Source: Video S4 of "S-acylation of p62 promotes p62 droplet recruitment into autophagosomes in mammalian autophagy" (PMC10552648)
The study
P62 collects ubiquitinated proteins into droplets that are degraded by autophagy. The authors study S-acylation, the attachment of a long-chain fatty acid to cysteines, and test whether it affects how p62 behaves with membranes.

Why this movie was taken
It is a cell-free test with giant unilamellar vesicles (GUVs), micrometre-wide artificial spheres bounded by a single lipid bilayer. The GUV lipids include a rhodamine-labelled lipid (red) and a biotin lipid that anchors them to a streptavidin-coated slide. Purified recombinant GFP-tagged p62 fragment (residues 155–440, green), made in E. coli, was injected into the chamber. Left panel (A, GFP-p62): unmodified protein. Right panel (B, GFP-p62-palm): the same protein chemically conjugated to palmitate-maleimide, a mimic of acylated p62. Laser scanning confocal time-lapse; the methods give 60 min of observation, but no clock is printed and the frame interval is not stated. The panels appear to be separate recordings, possibly of different length. Scale bars 4 µm.

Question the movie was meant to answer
Where is the green signal relative to the red vesicles in each panel, and does this change over time?

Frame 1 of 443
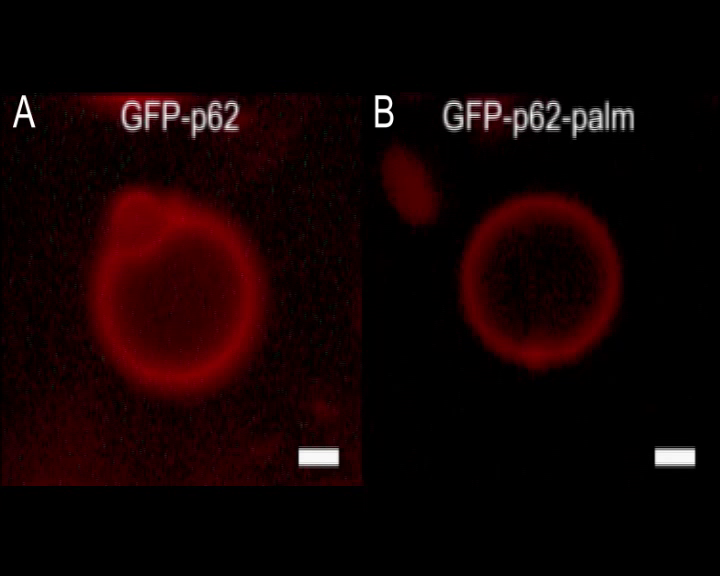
This system strips autophagy down to one question: can p62 hold onto a lipid bilayer by itself? In cells, p62 uses its PB1 domain to polymerise, its UBA domain to bind ubiquitinated cargo, and its LIR motif to dock on LC3 in the growing autophagosome membrane. The 155–440 fragment retains the LIR and UBA but lacks PB1, so the PB1-driven filaments that help build droplets are not expected. The described GUVs also carry no LC3, ubiquitin or enzymes, so any recruitment here should reflect direct contact between protein and lipid. A palmitoyl chain could insert its hydrocarbon tail into the bilayer, while unmodified p62 would have to rely on its own surface.

At present only the membranes are clearly detectable. The rhodamine lipid traces a closed rim around a dark lumen in each GUV, both roughly 16 µm across, so the bilayers are apparently intact. The unmodified-p62 vesicle has a smaller vesicle pressed against or joined to it; the palm vesicle is a single sphere with another lipid body nearby. GFP is not evident on either rim or clearly above background in solution, so the protein probably has not arrived or is too dilute to see. This is the baseline for both proteins.

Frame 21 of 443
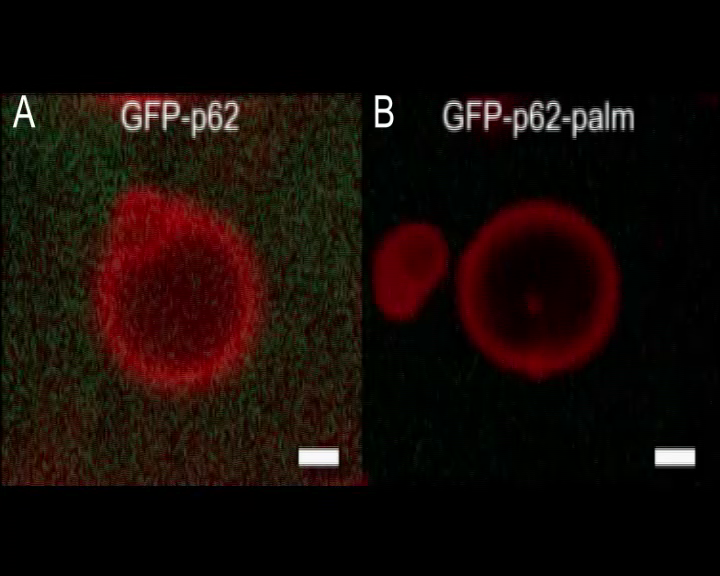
Unmodified GFP-p62 is now reaching its vesicle, and so far it behaves as a soluble protein. From about midway through the interval, GFP builds up gradually across the surrounding solution, probably as injected protein mixes and diffuses through the chamber. The lumen stays darker in GFP than the outside, as expected if a sealed bilayer blocks a folded protein of roughly 60 kDa. The rhodamine rim carries no distinct GFP layer, so any contact with lipid is too weak or too brief to concentrate p62 there.

GFP-p62-palm is barely above background by the end, and its rim is still lipid signal alone. That is too early to judge the palmitoyl anchor, because protein delivery may differ between the two recordings. The main palm vesicle stays nearly in place, consistent with its biotin tether, while smaller lipid bodies drift past, probably untethered. A small rhodamine spot now in its lumen is probably enclosed lipid; it shows no GFP.

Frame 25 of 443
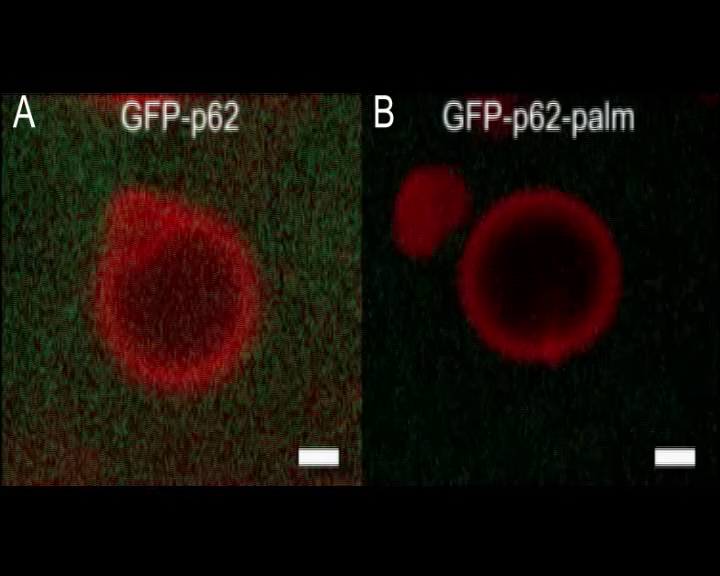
Neither protein has coated its membrane yet, but both are still arriving. Unmodified GFP-p62 keeps building up in the solution around its vesicle, by roughly a third over these few frames, while the lumen stays darker and no GFP layer forms on the rhodamine rim. More protein beside the bilayer is therefore not yet giving visible enrichment on it.

GFP-p62-palm is perhaps just starting to arrive: the solution outside its vesicle looks very slightly brighter in GFP by the end, but the rim and lumen do not. With so little protein detectable, a bare rim says nothing yet about whether the palmitoyl chain can insert.

The lipid is more mobile than the protein pattern. The smaller body slides about 6 µm along the outside of the palm vesicle without visibly fusing, probably carried by flow, while the larger vesicle shifts only about 1.4 µm. The spot in its lumen vanishes, most likely by leaving the focal plane, and the small lipid bump on its rim persists without GFP.

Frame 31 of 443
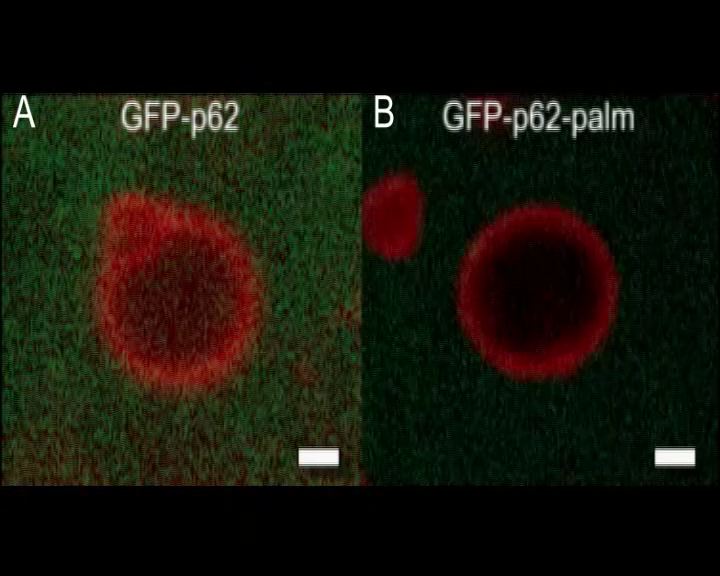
GFP-p62-palm is now clearly reaching its vesicle: GFP in the surrounding solution rises fairly evenly, about threefold on the displayed scale, while the lumen stays dark. This supports the earlier hint of arrival and suggests that the bilayer is sealed to protein. The outer rim may show a faint trace of GFP by the end, but it is too close to the noise to count as insertion. The protein is still dilute, so few palmitoyl chains may have met the membrane yet.

Unmodified GFP-p62 also keeps accumulating, by about another third, and still forms no layer on the rhodamine rim despite its longer exposure. Small GFP-bright particles appear briefly near this vesicle and then vanish. They are probably protein aggregates drifting through the focal plane, and they do not visibly stay on the lipid.

The small lipid body beside the palm vesicle changes outline and drifts away, so its earlier closeness led to no visible fusion.

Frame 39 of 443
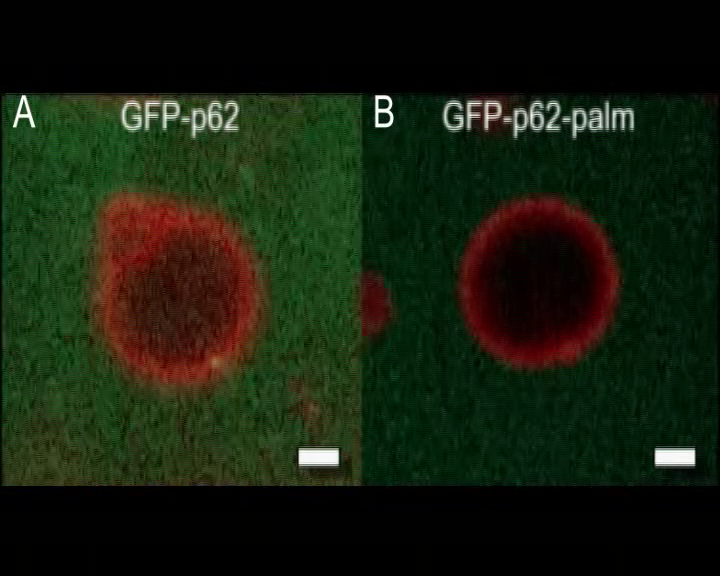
Both proteins are becoming more concentrated around their vesicles, and the unmodified one still gives the clearer answer. GFP-p62 rises visibly in the solution, yet the rhodamine rim gains no continuous GFP layer. More protein has not produced more binding, which argues that this fragment has little affinity for bare lipid. A small GFP-bright speck appears on the right side of the rim, disappears, and one is seen again lower down at the end. Such specks are probably aggregates touching or passing the membrane, not a spreading coat.

GFP-p62-palm also increases outside its vesicle but remains dimmer than unmodified p62. The outer rim has a faint, patchy GFP tint, slightly more convincing than before. This could be the first palmitoyl chains inserting, but blurred overlap between the rim and the brightening solution would look similar. The lumen stays dark, so the bilayer still excludes protein. The neighbouring lipid body drifts mostly out of view without acquiring a GFP coat.

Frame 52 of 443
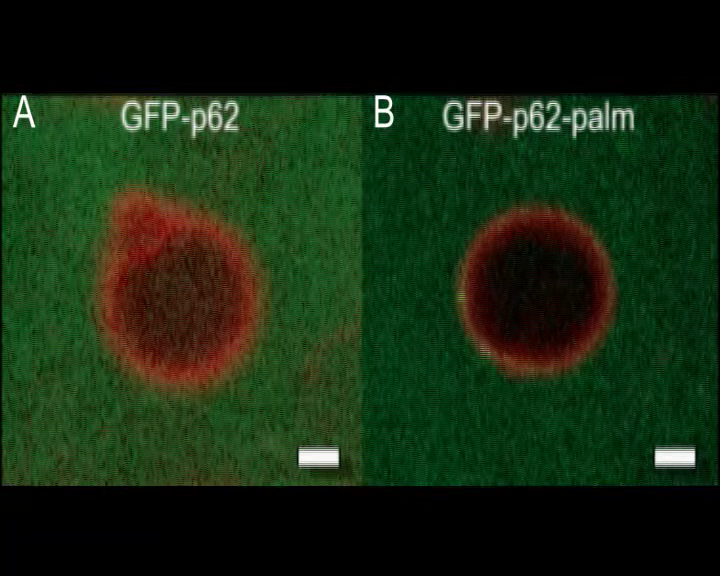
GFP-p62-palm is now probably starting to bind its vesicle. As its level in the surrounding solution rises, the outer edge of the rhodamine rim shifts from lipid signal alone to lipid and GFP together, with brighter GFP patches from about two-thirds of the way through, mainly along the left side and lower edge. By the end the rim is about as bright as the solution, some 1.4 times brighter than the unmodified rim was at the same solution brightness, so blurred overlap alone no longer explains it. The likely cause is palmitoyl chains inserting into the outer leaflet. The patches change position, so they may be small protein clusters landing or sliding in the fluid bilayer; they are not yet a continuous coat. The lumen stays almost dark, so the membrane is still sealed to protein.

Unmodified GFP-p62 still looks brighter in its solution, yet its rim gains no GFP layer, and passing specks do not stay. This points to the lipid anchor rather than protein supply, although the two recordings may not share a brightness scale. The unmodified lumen also brightens, to about two-fifths of the outside level; this is probably blur from above and below, but slight leakage cannot yet be excluded.

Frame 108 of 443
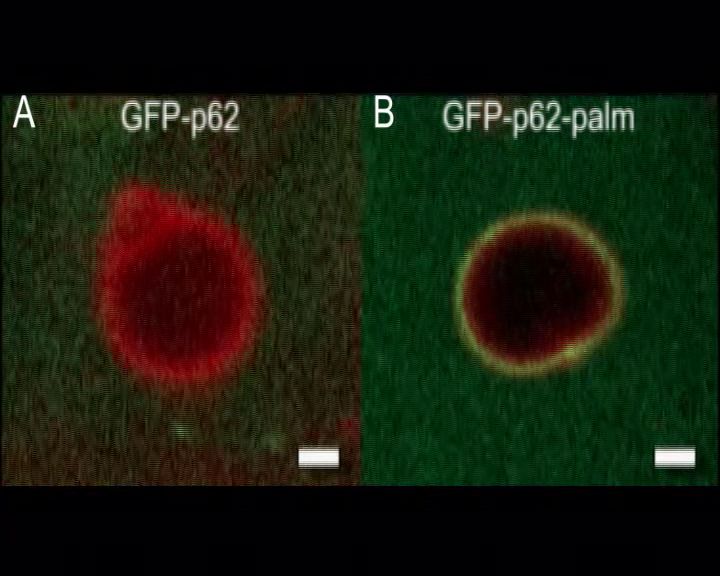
GFP-p62-palm now coats its vesicle. The scattered patches give way to a nearly continuous layer in which GFP overlaps the rhodamine rim. The rim nearly doubles in GFP, mostly in the first two-thirds of the interval, while the solution rises only slightly, levels off and then falls by about a quarter. Protein is therefore concentrating on the bilayer, most likely as palmitoyl chains insert into the outer leaflet and the anchored protein spreads in the fluid lipid. Bright clusters touch the rim and disappear, so they are not the main coat. The lumen stays dark, so binding has not visibly breached the membrane. The vesicle also flattens on its lower right side; inserted protein could alter membrane tension, but contact or tethering could do the same.

Unmodified GFP-p62 instead fades from its solution, mostly in the second half, without any matching gain on the rim. Dilution, loss to chamber surfaces or bleaching could explain this. The haze in its lumen fades at least as fast, so it was probably blurred light rather than protein that had leaked in and been trapped. A GFP-bright aggregate about 3.5 µm across touches the small attached vesicle but does not stay. Although soluble protein is now lower here, its earlier higher level also produced no coat.

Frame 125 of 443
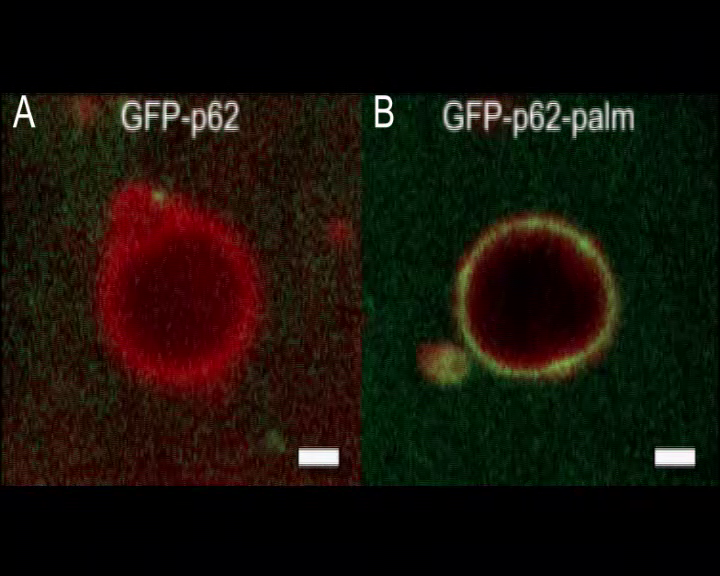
GFP-p62-palm stays on its vesicle while the surrounding protein thins out. GFP in the solution falls steadily over the interval, yet the rim remains continuously coated and stands out more sharply. That rules out blurred solution signal as the source of the coat, and suggests that the palmitoyl anchor releases slowly or that rebinding keeps pace. Uptake by other membranes, dilution or bleaching could each lower the free pool. A small lipid body that arrives beside the vesicle also carries GFP, so binding is not peculiar to one bilayer; its GFP and rhodamine are slightly offset, probably because it moves between channel scans. The lumen stays dark.

The flattened lower right side deepens into a bumpy dent, then relaxes and varies until the vesicle is nearly round. The earlier flattening was therefore reversible, as in a slack bilayer, rather than lasting remodelling by p62.

Unmodified GFP-p62 still forms no coat. Only a GFP speck, probably an aggregate, sits at the junction with the small attached vesicle by the end.

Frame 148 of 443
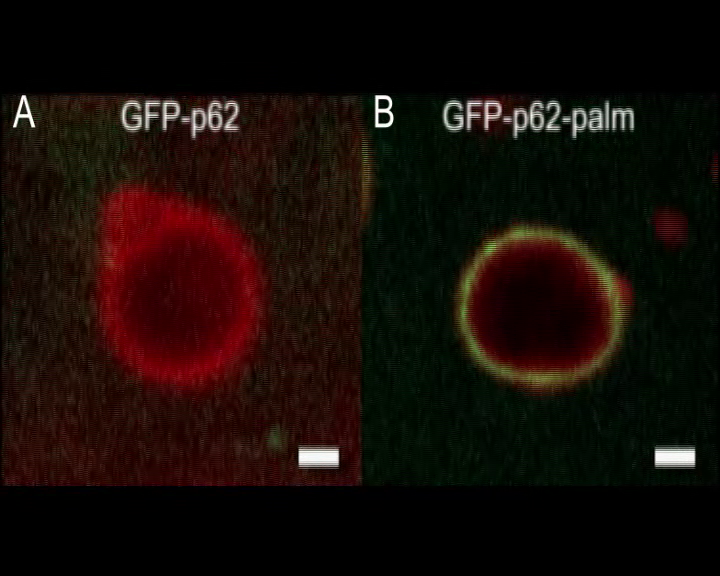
GFP-p62-palm remains on its vesicle as the free protein falls further, so the coat no longer depends visibly on a rich supply in solution. GFP around the vesicle drops mostly in the first half, while the rim stays continuously coated. This fits slow release of the palmitoyl anchor, though rebinding from a dilute pool could contribute. Brighter GFP patches shift around the rim and the layer looks fairly even by the end, as expected if protein or clusters move in a fluid bilayer. The lumen stays dark, and the lower-side dent comes and goes, again suggesting a slack membrane.

Protein is spread very unevenly over the other bodies in the chamber. Early on, compact bodies about 3.5 µm across drift past with far more GFP than the rim and some rhodamine, probably lipidated protein clumped with lipid. Later, small bodies near or touching the vesicle show mainly rhodamine. These may have met less protein or have less accessible bilayer; motion between channel scans could also hide some overlap.

Unmodified GFP-p62 also fades from solution without coating its rim. Hazy GFP bodies pass the small attached vesicle early, and specks at the junction come and go, so neither seeds stable binding.

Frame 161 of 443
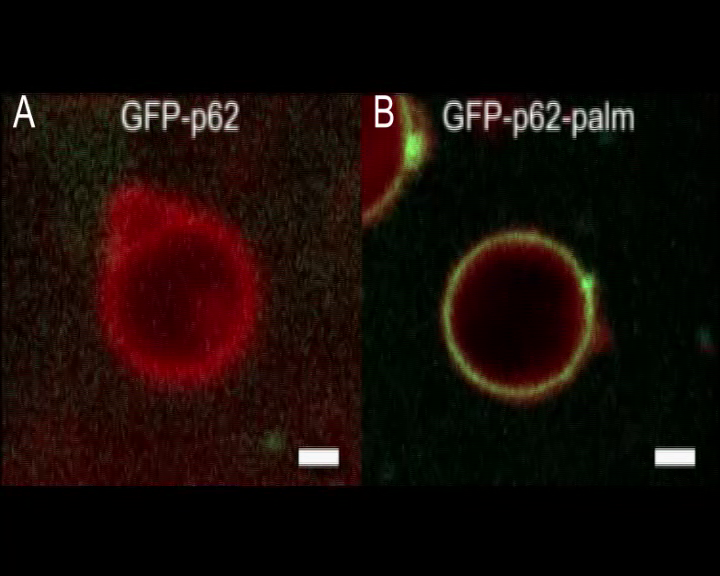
GFP-p62-palm is now clearly seen coating a second large vesicle, which strengthens the case that the palmitoyl chain lets p62 bind bilayers generally. This neighbour, so far only a thin arc at the edge of view, drifts further in with GFP along its rhodamine rim, so it probably picked up protein elsewhere in the chamber. Its rim also carries a bright GFP cluster that shifts and varies but is present at the end, perhaps an aggregate of lipidated protein or a membrane fold.

The original vesicle keeps its continuous coat while GFP in solution becomes slightly dimmer still. Bright spots appear on its rim, change position and vanish, with one on the right side at the end, so clusters come and go over a stable layer. The vesicle becomes rounder and moves about 2 µm at the end, its lumen still dark. The lipid body attached to it is mostly rhodamine but shows GFP in some frames, so coating is uneven between lipid structures.

Unmodified GFP-p62 forms no coat; specks at the junction with the small vesicle again fail to stay.

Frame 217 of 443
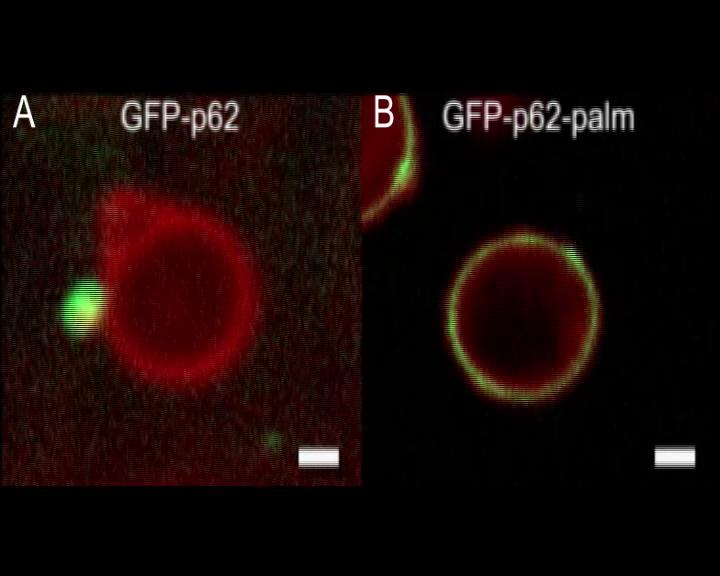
GFP-p62-palm keeps its vesicle coated even though protein in the surrounding solution falls to almost undetectable levels well before the end. With so little visible free protein, rebinding from solution becomes a weaker explanation, and slow release of the palmitoyl anchor a stronger one. Bright clusters are most numerous in the first half, change position around the rim, then mostly merge into a smoother layer or leave, with one patch remaining at the upper right. This fits mobile protein in a fluid bilayer. The neighbouring vesicle also keeps its coat and bright cluster, and both lumens remain free of visible GFP.

Unmodified GFP-p62 still forms no coat. A faint GFP tint lingers at the junction with the small vesicle for much of the interval, probably protein caught in the crevice, but does not spread. At the end, a GFP-bright body about 4 µm across drifts in and touches the vesicle's left side. Unlike the earlier GFP-bright aggregate, it also carries about twice the surrounding rhodamine signal, so it is probably protein clumped with lipid. The unmodified fragment can therefore be held together with some lipid, although the smooth bilayer beside it gains no visible GFP layer.

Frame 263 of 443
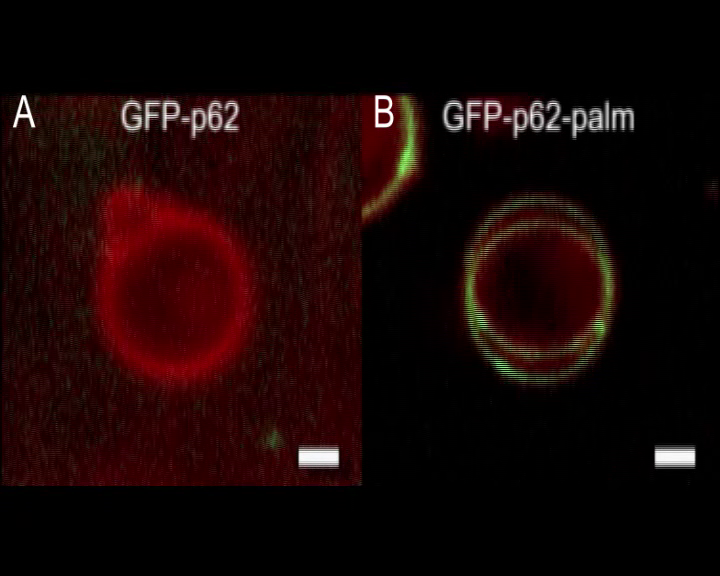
GFP-p62-palm stays on its vesicle with almost no protein visible in solution, so the coat again looks anchored rather than sustained by a large free pool. The layer remains continuous and brightens slightly while the rhodamine rim does not. Some protein may now arrive in clumps: late on, a small GFP-bright particle drifts up to the right side, lodges on the rim and stays for at least several frames. A GFP-coated vesicle about 5 µm across also rests against the left side earlier without visibly fusing, then leaves focus, and the large neighbour stays coated, so binding extends across several bilayers. The doubled rim at the end is probably one vesicle in two blended positions about 2.5 µm apart as it shifts, not a second membrane or budding. The main lumen still shows no GFP.

Unmodified GFP-p62 leaves its rim uncoated. The large GFP-bright body slides from the left side to the lower left, then drifts off early. The rim it touched falls back to the uncoated level, so several frames of contact left no protein behind on the bilayer. Tiny specks at the small attached vesicle come and go without spreading.

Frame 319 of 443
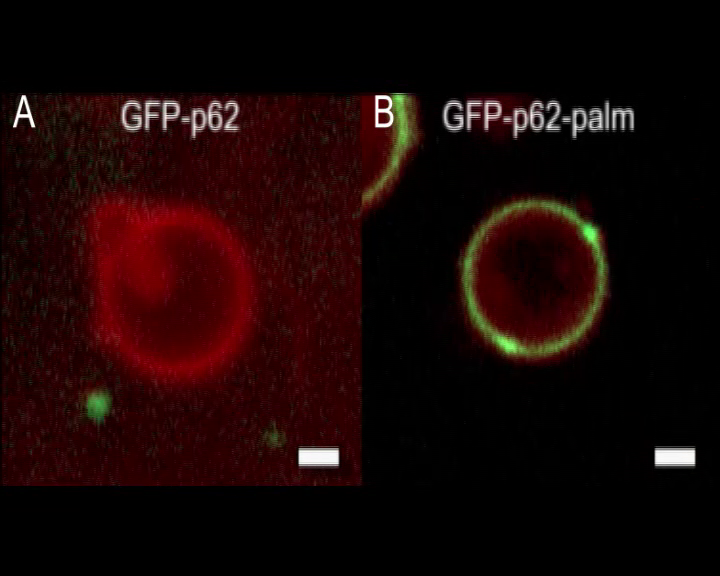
GFP-p62-palm holds its coat with almost no protein visible in solution, as expected if the palmitoyl chain leaves the bilayer slowly. GFP follows the rhodamine rim all the way round and grows somewhat brighter, while rhodamine does not. The rim is single again about 4 µm from where the vesicle sat before, which supports motion rather than budding. Its outline is now slightly smaller, near 14.5 µm rather than 15; a real loss of size or a focal plane further from the equator could explain this. One or more bright clusters appear at different places around the rim, at times protruding slightly outward. They are probably lipidated protein clusters or small attached lipid bodies carried in the fluid membrane, though vesicle rotation could also move them. The lumen shows no GFP and the neighbouring vesicle stays coated.

Unmodified GFP-p62 still forms no coat, even on newly arrived lipid. Two bright rhodamine bodies appear abruptly at the right side of its vesicle. One, partly ring-shaped and overlapping the lumen, shifts about 7 µm along the upper side until it lies beside the small vesicle and stays there; the other slides around the lower rim and fades within about ten frames. Both are probably lipid settling on the outer surface, though infolding is possible, and neither gains a GFP coat. A GFP-bright aggregate about 2.5 µm across drifts past without staying.

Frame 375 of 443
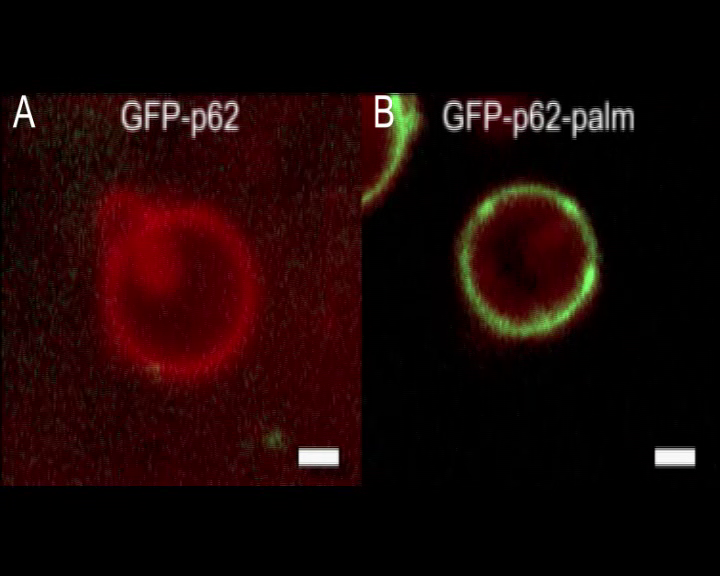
GFP-p62-palm remains anchored on its vesicle, with a continuous coat, no loss and almost no protein visible in solution. The two compact clusters seen before give way to several patches that change position and brightness around the rim, some spread along it, some bulging inward or outward, and at least four are present at the end. Lipidated clusters probably drift, split or merge in the fluid bilayer, although vesicle rotation and slight focus changes could bring different patches into view. The vesicle shifts by about 2 µm and stays nearly round, with no visible tubulation or rupture. Its outline shrinks further, from about 14.3 to 13.5 µm, while rhodamine haze in the lumen rises. A focal plane moving away from the equator would produce both, but water loss or shed membrane is also possible. The lumen shows no GFP, and the neighbour keeps its coat.

Unmodified GFP-p62 still does not coat its bilayer. The large aggregate drifts away early, another passes the left side mid-interval, and faint specks on the rim do not spread. The rhodamine patch over its lumen persists beside the small vesicle, and a second lipid bulge appears briefly at the lower left; neither gains GFP.

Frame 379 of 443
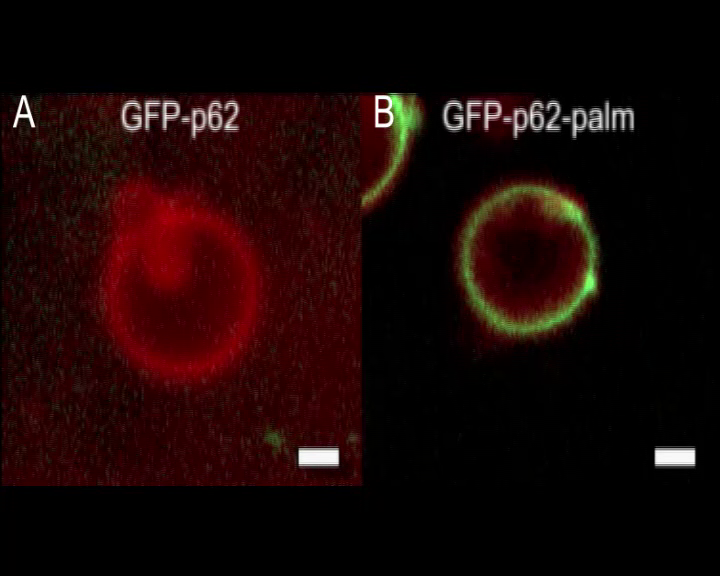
GFP-p62-palm keeps its continuous coat while the clusters within it rearrange in only a few frames. The upper-left patch disappears and the lower edge evens out, after a patch at the lower left comes and goes. The compact cluster on the right stays nearly in place and protrudes slightly at the end. Because its neighbours change while it stays, simple rotation of the whole vesicle becomes a weaker explanation. Clusters probably move or disperse separately in the fluid bilayer, or pass through the focal plane.

At the upper right, the rim broadens inward late on, with GFP and rhodamine together. Coated membrane is probably tilting or folding there, or a small lipid body lies against it; protein clustering alone would not readily explain the extra lipid signal. The rest of the lumen shows no GFP.

Unmodified GFP-p62 still forms no coat, and the speck low on its rim is gone. The lipid overlapping its lumen shifts slightly without gaining GFP.

